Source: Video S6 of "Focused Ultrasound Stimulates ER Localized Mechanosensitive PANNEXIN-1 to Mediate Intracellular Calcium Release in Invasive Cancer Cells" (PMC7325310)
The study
The authors apply low-intensity focused ultrasound, without contact, to cultured human cells, film intracellular calcium, and test with inhibitors, siRNA and transfection whether the membrane channel PANX1 plays a part.

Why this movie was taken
It is the control for a PANX1 knockdown. PC-3 cells, an invasive human prostate cancer line, were treated for 2 days with a negative (non-targeting) siRNA; a companion movie shows cells given PANX1 siRNA. The file number points to the control; no label in the frames confirms it. Cells are loaded with Fluo-4 AM, a dye that brightens when intracellular calcium rises. Single greyscale widefield view, 4× objective, 1 frame per second, about 240 s. The 46-MHz ultrasound is on from 50 to 200 s; its focus is about 70 µm wide and is not marked in the frames. No scale bar or printed clock.

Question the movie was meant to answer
Does calcium in these control cells change during the recording, and if so when, in which cells and with what time course?

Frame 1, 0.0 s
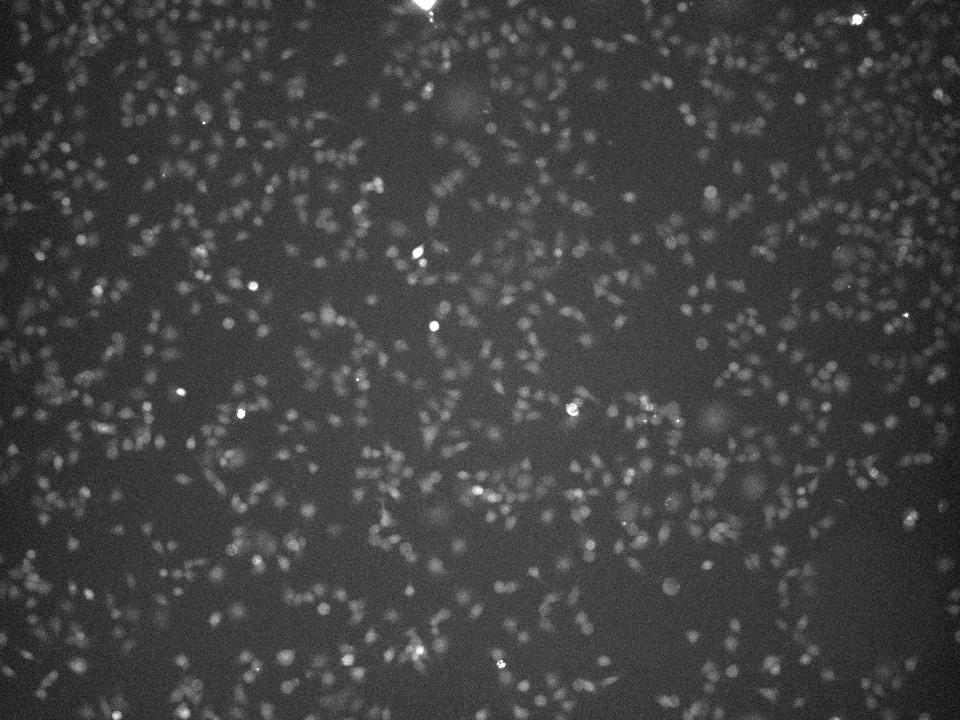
These PC-3 prostate cancer cells are at rest before the ultrasound starts, with cytosolic calcium apparently low: nearly all show only dim, fairly even Fluo-4 signal. In cells generally, pumps in the plasma membrane and endoplasmic reticulum hold cytosolic calcium near 100 nM, far below the levels outside the cell and inside the ER, so opening a channel in either membrane can raise it within seconds. PANX1 forms large-pore channels that can release ATP; in other cells, that ATP activates P2 receptors on the same cell or its neighbours, and PANX1 has also been proposed to leak calcium from the ER. The non-targeting siRNA should leave PANX1 in place, so this control tests whether 46-MHz ultrasound, starting at 50 s, triggers a calcium rise when the channel is available.

The cells lie singly and in loose clusters, with bare gaps between many of them, so a signal crossing those gaps would probably need a diffusible messenger such as ATP. A few scattered cells are already very bright, several of them compact and round; they are probably stressed or dying cells with high calcium, or heavily dye-loaded ones. Because Fluo-4 brightness also depends on loading, each cell's change from its own baseline will be the meaningful measure.

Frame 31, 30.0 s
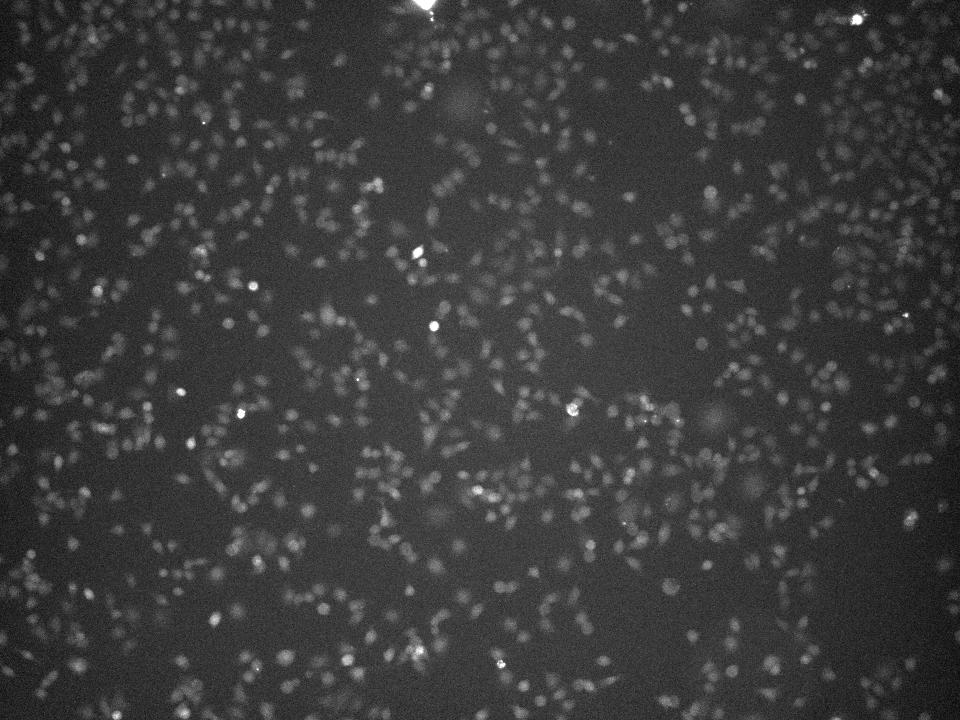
Before any ultrasound, nearly all of these roughly 950 PC-3 cells hold their cytosolic calcium steady, while two isolated cells toward the lower left raise theirs spontaneously. The lower one climbs from about 12 s, peaks at 24-25 s and is already fading at 30 s, which fits a transient in which calcium enters the cytosol and is then pumped back out or into the ER. The other, some distance above it, starts later and is still climbing at 30 s. Their neighbours stay dim, so no wave is spreading from either cell.

Such sporadic rises are common in cultured cancer cells and probably reflect brief release from IP3-sensitive stores or calcium entry; Fluo-4 alone cannot say which. A response to ultrasound will therefore have to stand out from this low spontaneous activity through timing, number of cells or spatial pattern. Cells and bare background drop together in steps within the first several seconds and are then flat to 30 s, so that change is a recording artefact rather than bleaching or falling calcium.

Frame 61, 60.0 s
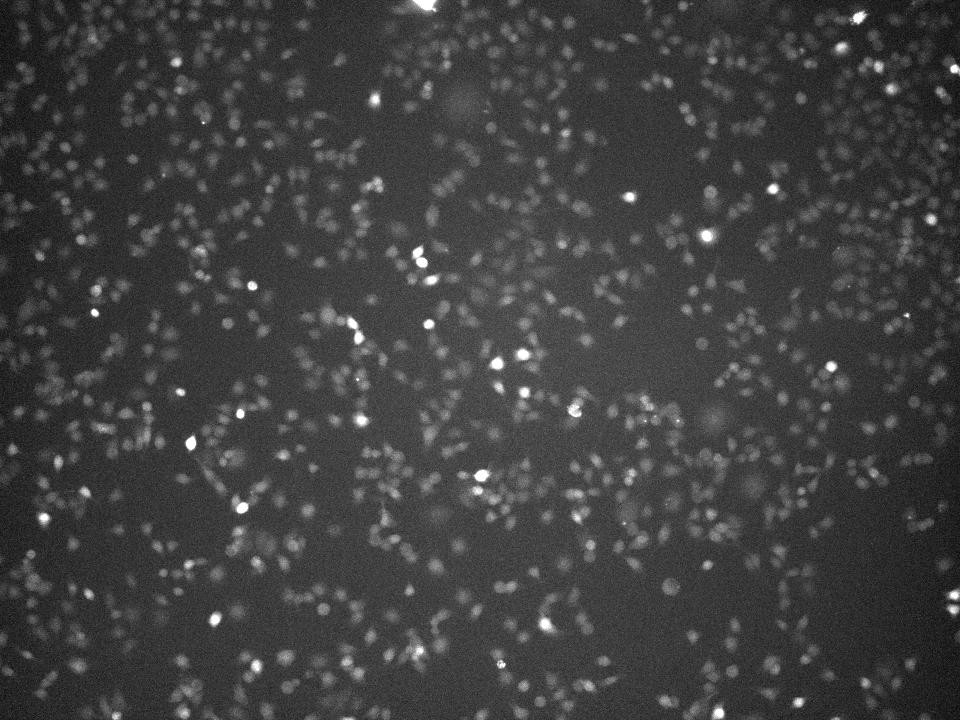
About ten seconds after the ultrasound starts, some three dozen of these PC-3 cells raise their cytosolic calcium, far beyond the earlier sporadic activity. Only one cell, right of centre, has clearly joined by 55 s; by 60 s responders lie right across the dish, while most cells, including many of their neighbours, stay at baseline. The upper spontaneous cell peaks near 35 s and recovers by about 48 s, and both spontaneous cells fire again at 59-60 s, so already excitable cells are among the first recruited.

The first responders show no wave front, so the trigger probably reaches cells far outside the 70-µm focus, through streaming, shear or a fast-spreading messenger. In other PC-3 work with 38-MHz ultrasound, responses also began 5-25 s after onset, spread at 50-100 µm/s, crossed a scraped gap and were attributed to a diffusible signal [PMC5545605]. ATP released through PANX1 is a candidate; nothing here reports it. A bright rounded cell near the centre jumps by about a third of a cell width at 49 s and then creeps on, as expected if radiation force or flow begins at that moment. The delay suggests a step that builds up, such as ATP or IP3.

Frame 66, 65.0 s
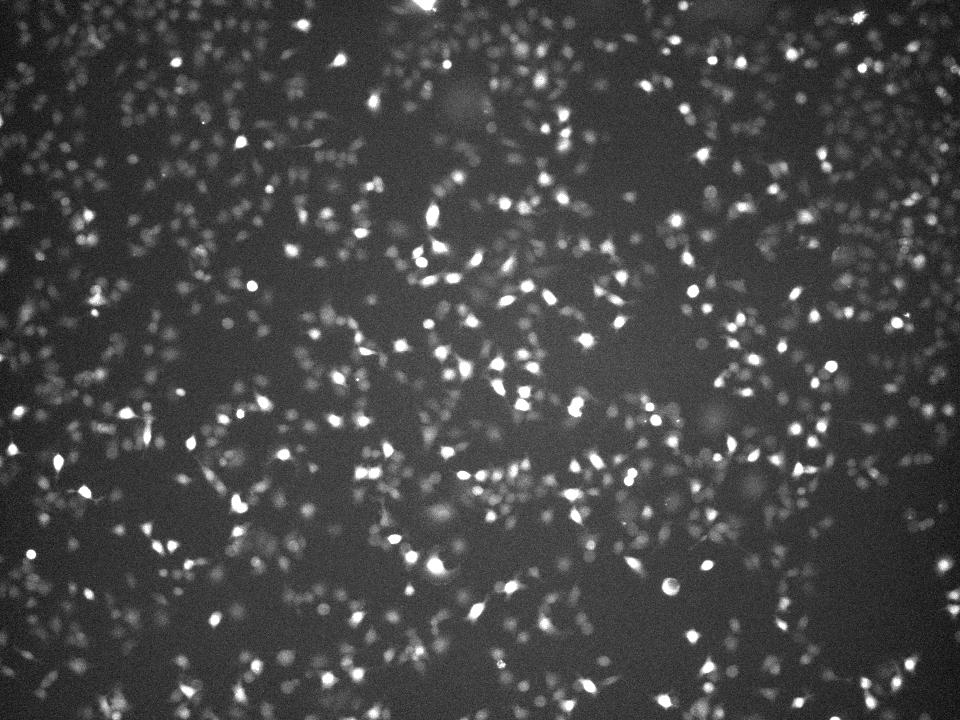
The calcium response now becomes a population event: about 200 PC-3 cells, over a fifth of those in view, are active by 65 s, with 25-45 more each second. A single cell typically takes about 3-5 s from baseline to its bright level, whereas recruitment of the population takes far longer. That fits a slowly building trigger, such as ATP or shear, pushing each cell past its own threshold, after which IP3 receptors probably release stored calcium regeneratively; entry through channels would look similar.

Recruitment is densest in the centre (about 40% of cells) and right (about 30%), lower along the left and in the crowded upper-right patch (15-20%), and least in the upper left (7%), so the stimulus is probably graded. Even so, new responders appear far apart at once without an orderly front, so differences between individual cells matter more than position. Runs of adjacent cells light up, but so do many separated ones. Two early responders right of centre and above it, active by 60 s, have already faded, so calcium clearance can take only seconds.

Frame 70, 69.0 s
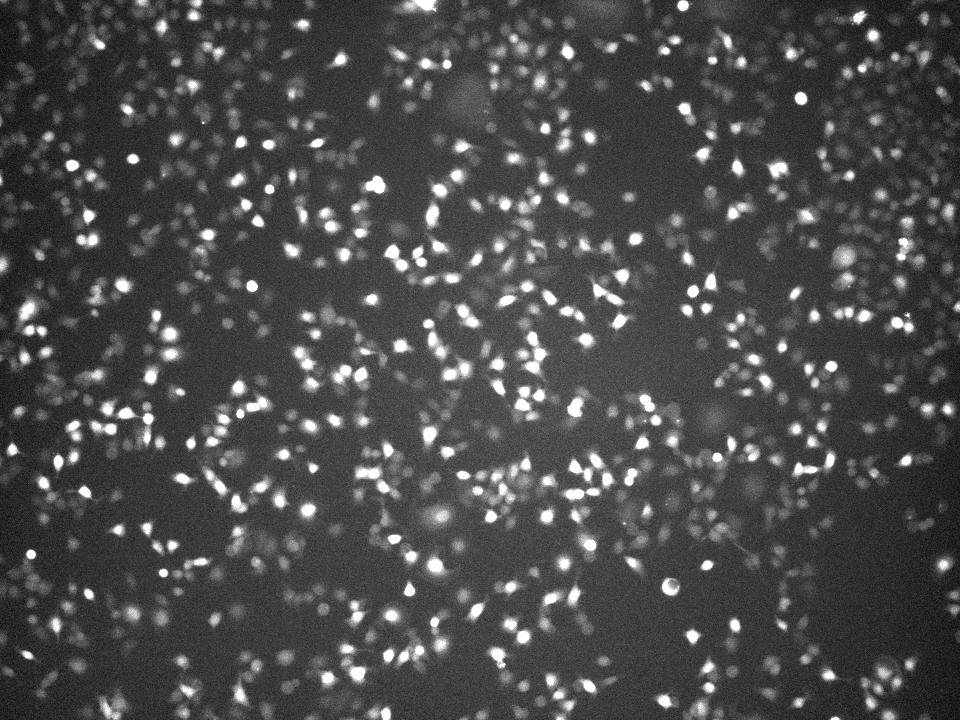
The PC-3 response now reaches the left side of the dish, where the share of cells with raised cytosolic calcium goes from about 18% at 65 s to 44% at 69 s; the upper left joins more sparsely, at about a quarter. The centre, ahead throughout, has reached about 60%, so this later recruitment supports a stimulus that is weaker or slower to build away from it. It does not separate direct stimulation from a spreading messenger: PC-3 calcium waves under 38-MHz ultrasound travel at 50-100 µm/s for over a millimetre, carried by a signal outside the cells [PMC5545605], and without a scale bar the speed here cannot be compared closely. Within each region cells still switch on many seconds apart, so no sharp front sweeps through.

In one column of left-hand cells several brighten together by 68 s and the one above follows by 69 s; local relay or similar thresholds could give that order.

Some earlier responders, above and left of centre and in the upper right-centre, are already dimming, so pumps are probably outpacing release there while other cells still rise. In the crowded upper-right patch about a quarter of cells now respond.

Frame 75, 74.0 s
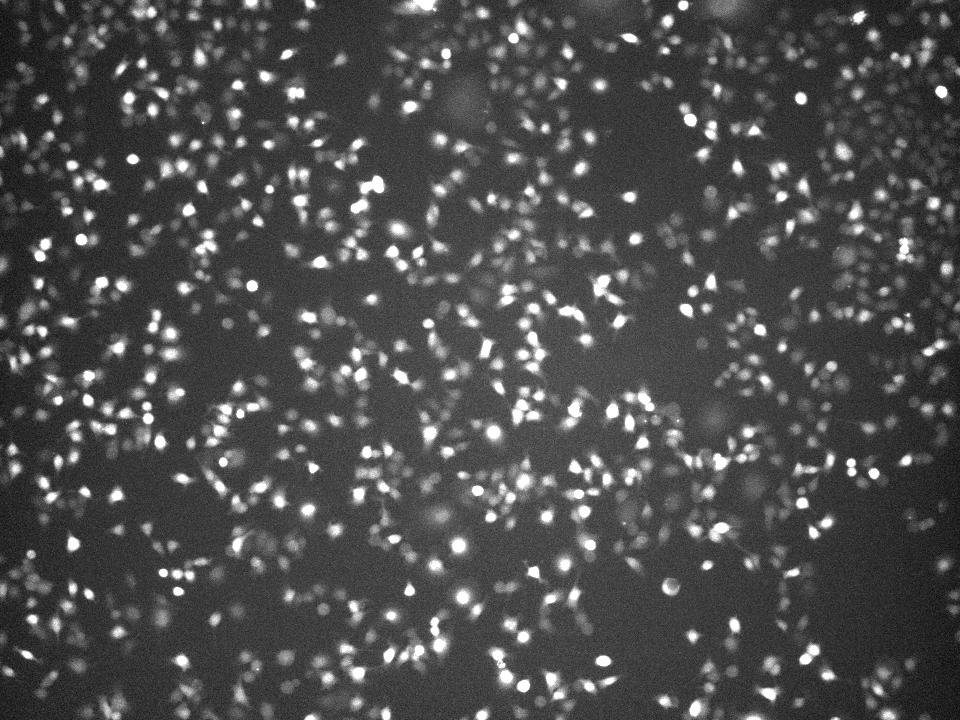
The calcium response is close to its crest, with about half of all cells active, while the earliest responders begin to recover. Between 69 and 74 s the upper-left PC-3 cells nearly double their share of active cells, from about a quarter to a half, and the left rises from 44% to 64%. The centre also still gains, from about 60% to 74%, so new recruitment there outweighs recovery. The crowded upper-right patch lags at a little over a third, including cells in its interior. This order, centre then left then upper left, strengthens the case for a trigger that reaches threshold later away from the centre, whether through weaker flow or slower ATP build-up.

Meanwhile many upper-central cells and a pair on the left, bright at 69 s, have partly faded although the ultrasound is still on. These cells' rises are therefore transient: pumps clear calcium, probably helped by store depletion, IP3-receptor inactivation or P2-receptor desensitisation. Fading cells sit beside fresh responders, such as one near the centre that first brightens at about 71 s, so the decline is cell by cell rather than a general dimming of the dye.

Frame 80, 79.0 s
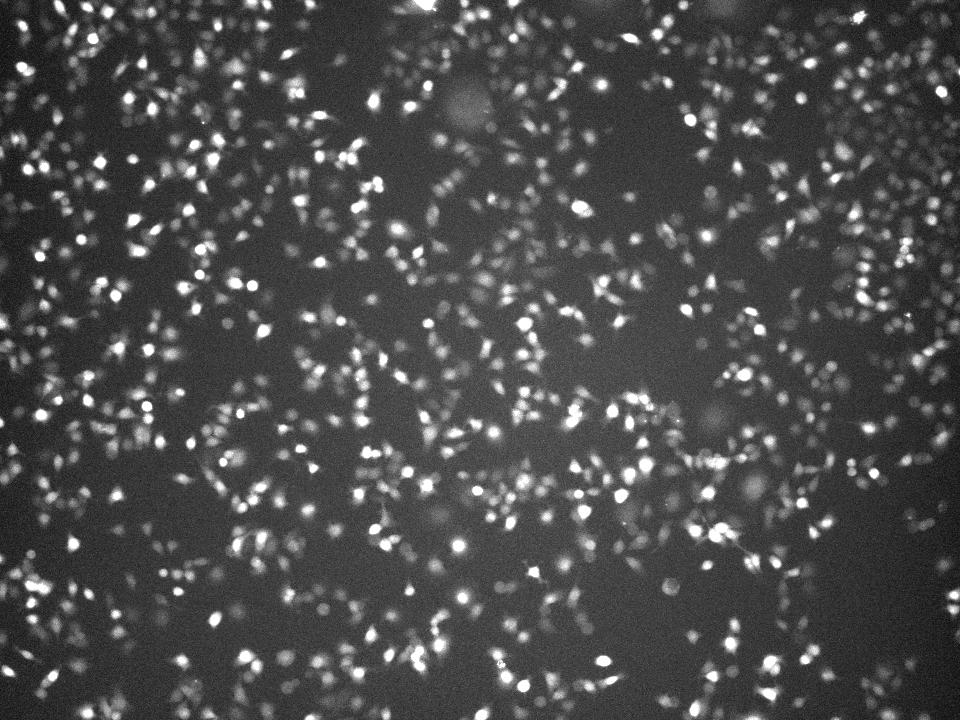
The PC-3 response passes its overall crest at about 75-76 s, when roughly half of the cells are active at once. By 79 s the centre has begun to decline, from 74% to 67% of cells active, but the left is still climbing, from 64% to 76%, and the upper left has only just turned. The total has therefore barely changed: recoveries in the centre are balanced by recruitment farther out. Cells that were bright at 74 s decline gradually, over longer than their 3-5 s rise, as expected when a regenerative release or entry phase ends and pumps take over.

An isolated left-hand cell rises sharply at 74-75 s and stays bright, and cells in and along the inner edge of the crowded upper-right patch now join, including a short column that lights up at about 77-78 s. That patch, at about 45%, was at least partly delayed rather than simply unresponsive.

Two blurred bodies, probably loosely attached cells above the focal plane, also brighten in place. If they are cells, firm spreading on the dish may not be required, which would suit a soluble signal such as ATP, though flow could still reach them.

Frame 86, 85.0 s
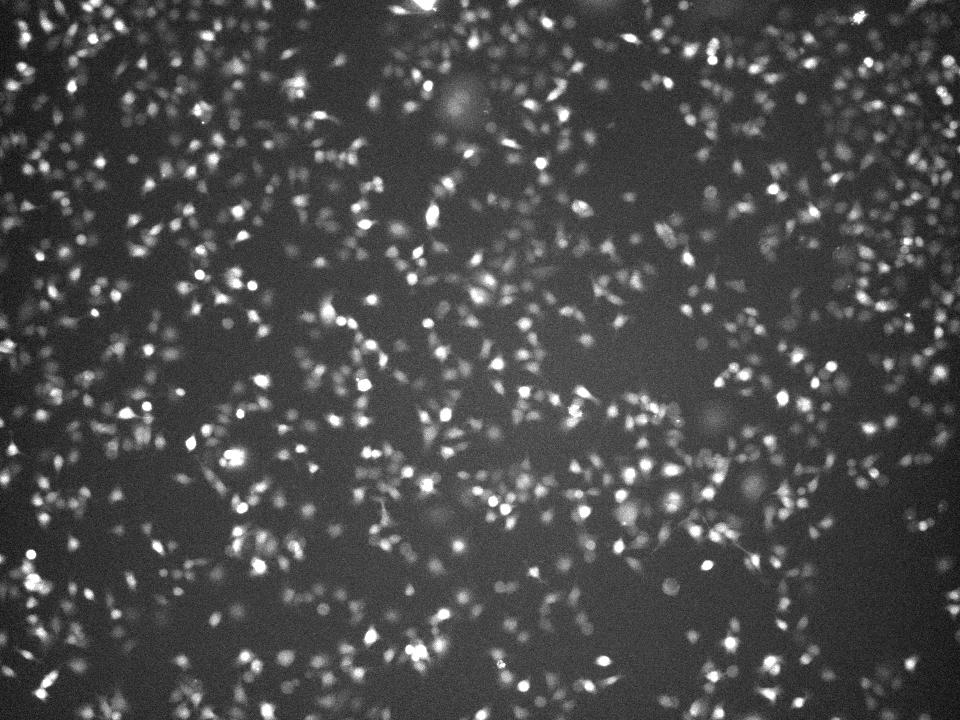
The control PC-3 population is now in net decline with the ultrasound still on: active cells fall by about an eighth between 79 and 85 s. The drop is steepest on the left (76% to 52%) and upper left, while the right and lower right hold level and the lower left still gains. Pumps are probably outpacing release or entry in most regions, but the trigger has not ended, because other cells are still firing, most of them for the first time.

Some are already firing again. An elongated upper-central cell that was bright at 65-69 s and dim by 79 s rises anew at 81-82 s. A cell in the short chain above it brightens about a second earlier, but the cell lying between them stays dim to 85 s. A signal handed from neighbour to neighbour should not skip that cell, so separate timing of each cell's own release, or a shared messenger meeting different sensitivities, fits better. A small cluster below brightens over about 80-83 s, and a large left-central cell rises only from about 83 s, so delays vary widely even among nearby cells.

Several blurred bodies brighten, including two right of centre, strengthening the view that they are living, responsive cells.

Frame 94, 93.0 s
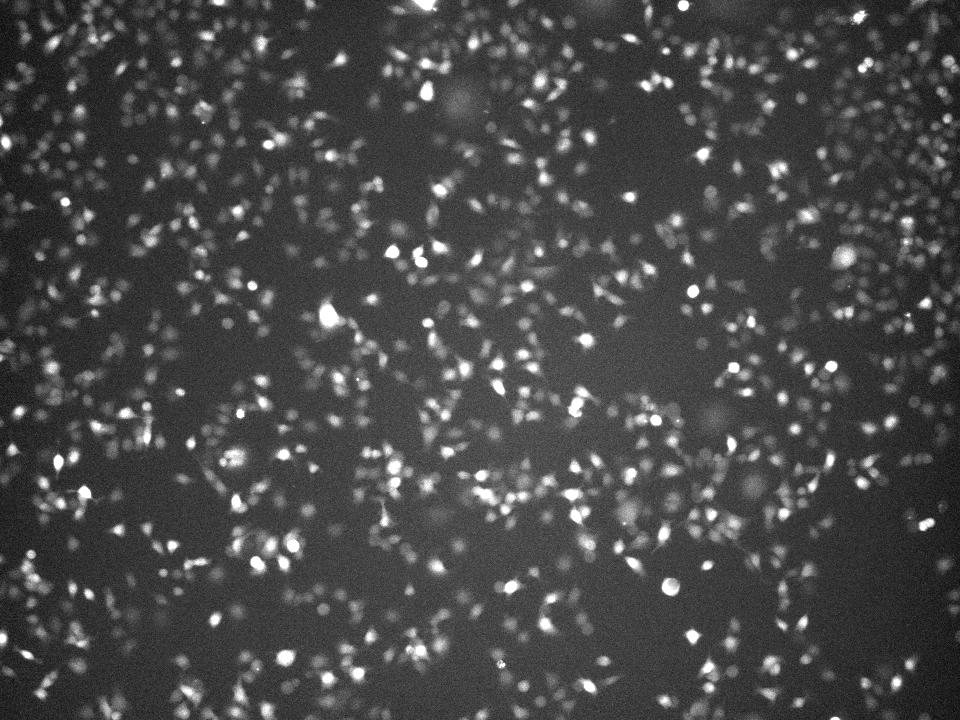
The control cells move from a first response into repeated firing: the population keeps lowering its calcium, most steeply in the lower centre (about half of cells active to a third), yet some 150 rises begin between 85 and 93 s, and two-thirds come from cells that had already fired. A big rounded cell in the lower right-centre shows this. It fired at about 63-66 s, had cleared by the mid-80s, and rises again at 88-90 s, about 25 s after its first rise. A large body at the inner edge of the upper-right patch, bright at 66-70 s, also returns by 92 s. Recovery of stores and IP3 receptors under a lasting stimulus would give such repeats; renewed calcium entry is possible.

First responses have not ended. The large cell left of centre, silent through the crest, climbs over 83-86 s and is still at a plateau at 93 s, though the signal is probably saturated there and hides the true peak. Delayed ATP build-up or a high threshold could explain so late a start.

Active cells lie far apart, with no advancing front. In a lower-central chain, two adjacent cells brighten at about 92-93 s, too close together to separate relay from similar delays.

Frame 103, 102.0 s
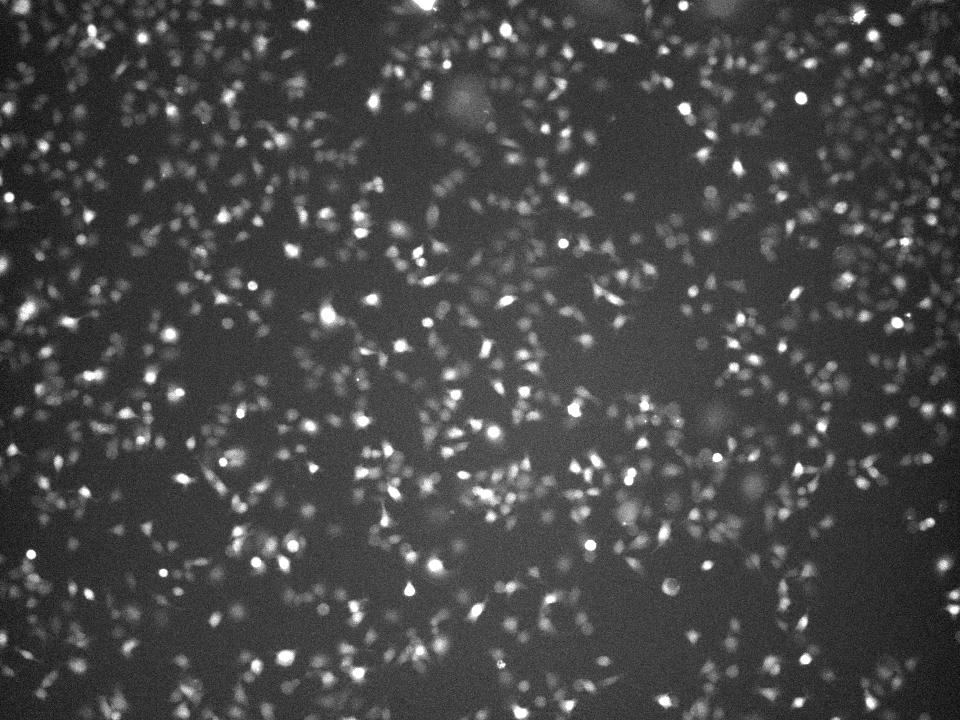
The control cells have settled into sustained, asynchronous, mostly repeated firing: overall calcium stays below the crest, yet about 135 rises begin between 93 and 102 s, and roughly four in five come from cells that had fired before. A round cell near the centre brightens by 96 s after an earlier rise peaking near 74 s, and a cell beside the upper-right patch is bright by 98 s after being bright at 70-78 s. Repeats some 20-30 s apart are what IP3-driven release, pumping and refilling would give, with each cell running on its own clock; this explains scattered rises better than one travelling wave or late first thresholds.

Recovery does not wait for the ultrasound to stop. The rounded lower-right-centre cell is dimming steeply by 102 s, after its second rise at 88-90 s, and the body at the patch margin that rose by 92 s has largely faded by 98 s. Typical transients stay above half their height for about 10 s. The large cell left of centre, still bright about 16 s after reaching its plateau, probably sustains calcium entry or release, or clears more slowly.

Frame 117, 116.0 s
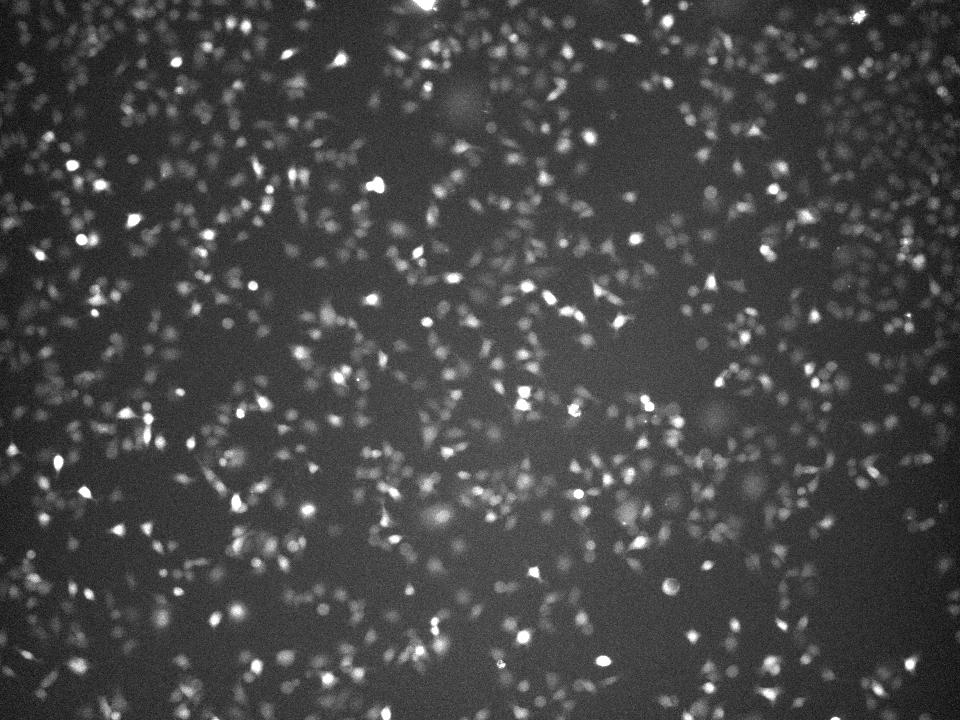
The control cells keep firing one by one under continuing ultrasound, while overall calcium falls further, to about 22% of cells active at 116 s. Nine in ten rises since 102 s are repeats, so most of the late activity, including that in the upper left, is the same cells firing again rather than newcomers. Refilled stores and recovered IP3 receptors would permit that. An elongated upper-central cell makes its third transient: bright at 65-69 s, again at 82 s, and now from about 107 s, fading by 116 s.

In a short chain just right of centre, one cell is bright by 114 s, its neighbour is rising, and the next is bright by 116 s. That order looks like local relay, but neighbouring cells have not been following one another within 1-3 s more often than chance during this later firing, so it may be coincidence between cells with separate rhythms.

The large cell left of centre finally clears its calcium, mostly between 103 and 115 s, so even its prolonged rise ends during stimulation. A blurred body in the lower centre, bright at 66-74 s, brightens again from about 107 s, which fits a living cell with the same capacity to repeat.

